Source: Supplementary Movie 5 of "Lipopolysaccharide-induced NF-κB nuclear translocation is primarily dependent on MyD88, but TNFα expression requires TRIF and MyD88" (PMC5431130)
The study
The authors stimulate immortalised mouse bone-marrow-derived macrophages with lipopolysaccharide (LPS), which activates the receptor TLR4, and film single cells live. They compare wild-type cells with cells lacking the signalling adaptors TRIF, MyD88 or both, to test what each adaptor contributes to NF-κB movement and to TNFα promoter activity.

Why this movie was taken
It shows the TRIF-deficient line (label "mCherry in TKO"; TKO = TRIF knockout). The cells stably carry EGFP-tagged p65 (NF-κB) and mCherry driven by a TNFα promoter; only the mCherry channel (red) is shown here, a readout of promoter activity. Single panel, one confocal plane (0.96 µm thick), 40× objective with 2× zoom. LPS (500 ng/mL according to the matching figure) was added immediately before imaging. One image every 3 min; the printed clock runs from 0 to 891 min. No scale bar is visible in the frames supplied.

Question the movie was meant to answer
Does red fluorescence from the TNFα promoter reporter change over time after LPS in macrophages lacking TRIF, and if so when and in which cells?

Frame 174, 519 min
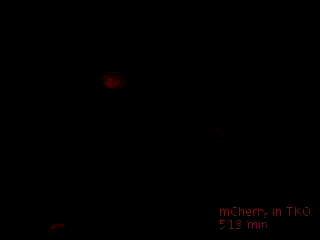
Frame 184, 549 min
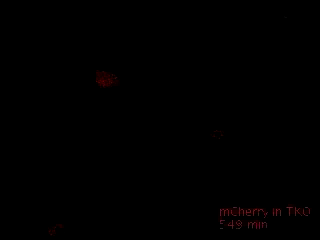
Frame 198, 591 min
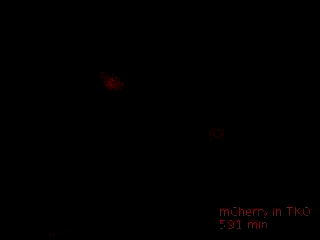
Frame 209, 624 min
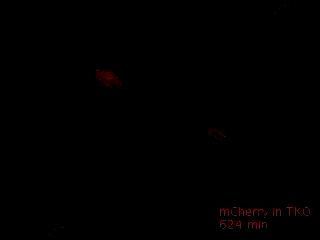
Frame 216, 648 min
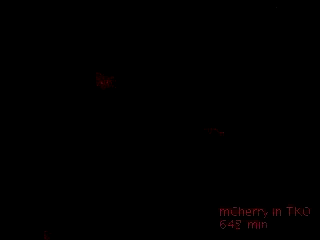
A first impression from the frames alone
A strong late reporter rise and three-hour plateau without an obvious early p65 trigger. The resident cell more than triples its reporter between 480 and 519 min and broadly holds the level, with dips, to about 705 min. Its p65 was described as clearly nucleus-excluded at 549 min and nearly even across the cell at 648 min. mCherry from the first p65 wave should have matured hours before, so the rise implies late production. Candidates are a brief second p65 entry just before 480 min, a factor other than nuclear p65, or late translation of stored transcript; LPS is known to control TNF mRNA stability and translation, though this reporter may lack the TNF 3' UTR. If mCherry here is as short-lived as in the first cell, the plateau requires hours of continued synthesis.

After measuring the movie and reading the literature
Slow late reporter build-up, exaggerated by display
One macrophage lacking TRIF slowly brightens between about 5.5 and 9.5 hours after LPS; the movie's black level and compression probably exaggerate the jump near 8.5 hours, and the cell had already moved NF-κB into its nucleus five times beforehand, though whether those pulses caused the rise was not tested.

What cannot be tested comes first: these movies have no transcript signal, no nuclear marker and no unclipped red images, so neither the cause of the rise nor its true fold can be established.

The first reader saw one TRIF-null macrophage brighten at 480-519 min and stay bright to about 705 min, apparently without a p65 trigger. The brightening is real and cell-specific. Displayed red rises threefold, from 4.5 at 440-480 to 13.7 at 516-546 min, while the cell's p65 brightness is flat and other cells do not step with it.

Its abruptness is less secure. Background is set to black, and before the step only a third of the cell's pixels exceed that level. Correcting for this gives mainly a climb from about 330 to 570 min. The correction worked in three of four wild-type tests. The sharpest jump is one frame, with visible square patches, although a blockiness score there was not exceptional. Against a pure ramp, a climb with a small extra step after 483 min fits better, and the brightest pixels still roughly double. Some real acceleration may therefore remain.

The p65 movie weakens the "no trigger" reading. This cell shows five nuclear p65 pulses, at about 30-42, 129, 213, 285 and 375 min, before exclusion until about 490 min; reporter becomes visible during that train. Apparent re-entries at 492 and 501 min each vanish within one frame, probably because the nucleus leaves the thin optical section (inference). More even p65 after 550 min is ambiguous and too late to start the rise.

Pulses are not a sufficient cause. All four tracked TRIF-null cells have them; only two show late reporter, one falls and one stays almost dark. This agrees with the paper's statement that p65 dynamics do not directly predict promoter activity. The plateau is ordinary: six of six measured wild-type positive cells stay above half-maximum longer, and one of six is similarly late. The reader's inference of continuing late production is reasonable for this cell; a p65-independent or translational mechanism is neither needed nor excluded.

The source paper plots TRIF-null reporter only to about 450 min and reports 1.2 ± 0.4-fold, with one outlier near 3.8; the cell's p65 peak times are typical. A review describes the related RAW-cell reporter, correlating with peak nuclear p65. What is new is one cell's later course: a weak, late case of known behaviour.

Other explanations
(1) Pure artefact with no biological rise: <5%; rise is cell-specific and lasts hours.
(2) Brief p65 re-entry just before or at 480-501 as trigger: ~8%. Partial filling at 492 (0.38) and 501 (0.68) reverts within 3 min (0.07, 0.21); at 501 area falls to 511 and bright field shows a refractile rim, suggesting an out-of-plane nucleus. The rise started earlier and a 12-min reporter delay would be implausibly short.
(3) Shape or focus as main cause: ~10%; as a contributor ~40%. For: rounding between frames 180 and 196, bright-field contrast 14.7 to 18.8, p65 mean 78 to 95. Against: p65 brightness is unchanged at the step; red does not track nuclear area in the plateau.
(4) p65-independent transcription (MAPK/AP-1) or late translation: ~15%. For: insufficiency of p65 pulses across cells, p65 exclusion ~400-490 and the better ramp+step fit. No direct evidence.
(5) Renewed nuclear p65 after ~550 helps sustain the plateau: ~30% that the entry is real; cannot cause the earlier rise. Ratio 0.6-0.8, but >0.2 frame-to-frame jumps in 11 of 60 intervals v 5 of 126 before. Not exclusive of the main explanation.

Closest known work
Nearest: PMC5431130 (source, opened): same lines, slow accumulation, variable response, p65/promoter mismatch. Left as new: only this one cell's course after 450 min beside its p65 trace.
PMC9277462 (review, keyword passages opened): TNF-promoter mCherry in NF-κB-tagged RAW cells correlates with maximum nuclear occupancy; relation to transcription unresolved. WT RAW, no TRIF loss.
PMC6302744 (review, keyword passages opened): same reporter, from Sung et al., used in infected RAW macrophages. Sung et al. itself not found, so promoter fragment, 3' UTR and mCherry stability are unverified.
PMC4608393, PMC8290835 (not opened, abstracts only): single-cell NF-κB input/output and transcriptional noise in other settings.

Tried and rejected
Global gain or focus. Red versus dark nuclear area in the plateau: Spearman 0.19 and -0.22, not significant. Cytoplasm-only fold (2.7 to 10.6, then 18) not used: the mask changes as the dark nucleus disappears, though it too rises. Regular keyframes: none clear; blockiness score inconclusive. Pure-ramp claim weakened after the model fit. 'Mid' track jumped to a neighbour and was dropped; the top-right and right tracks are less reliable late.

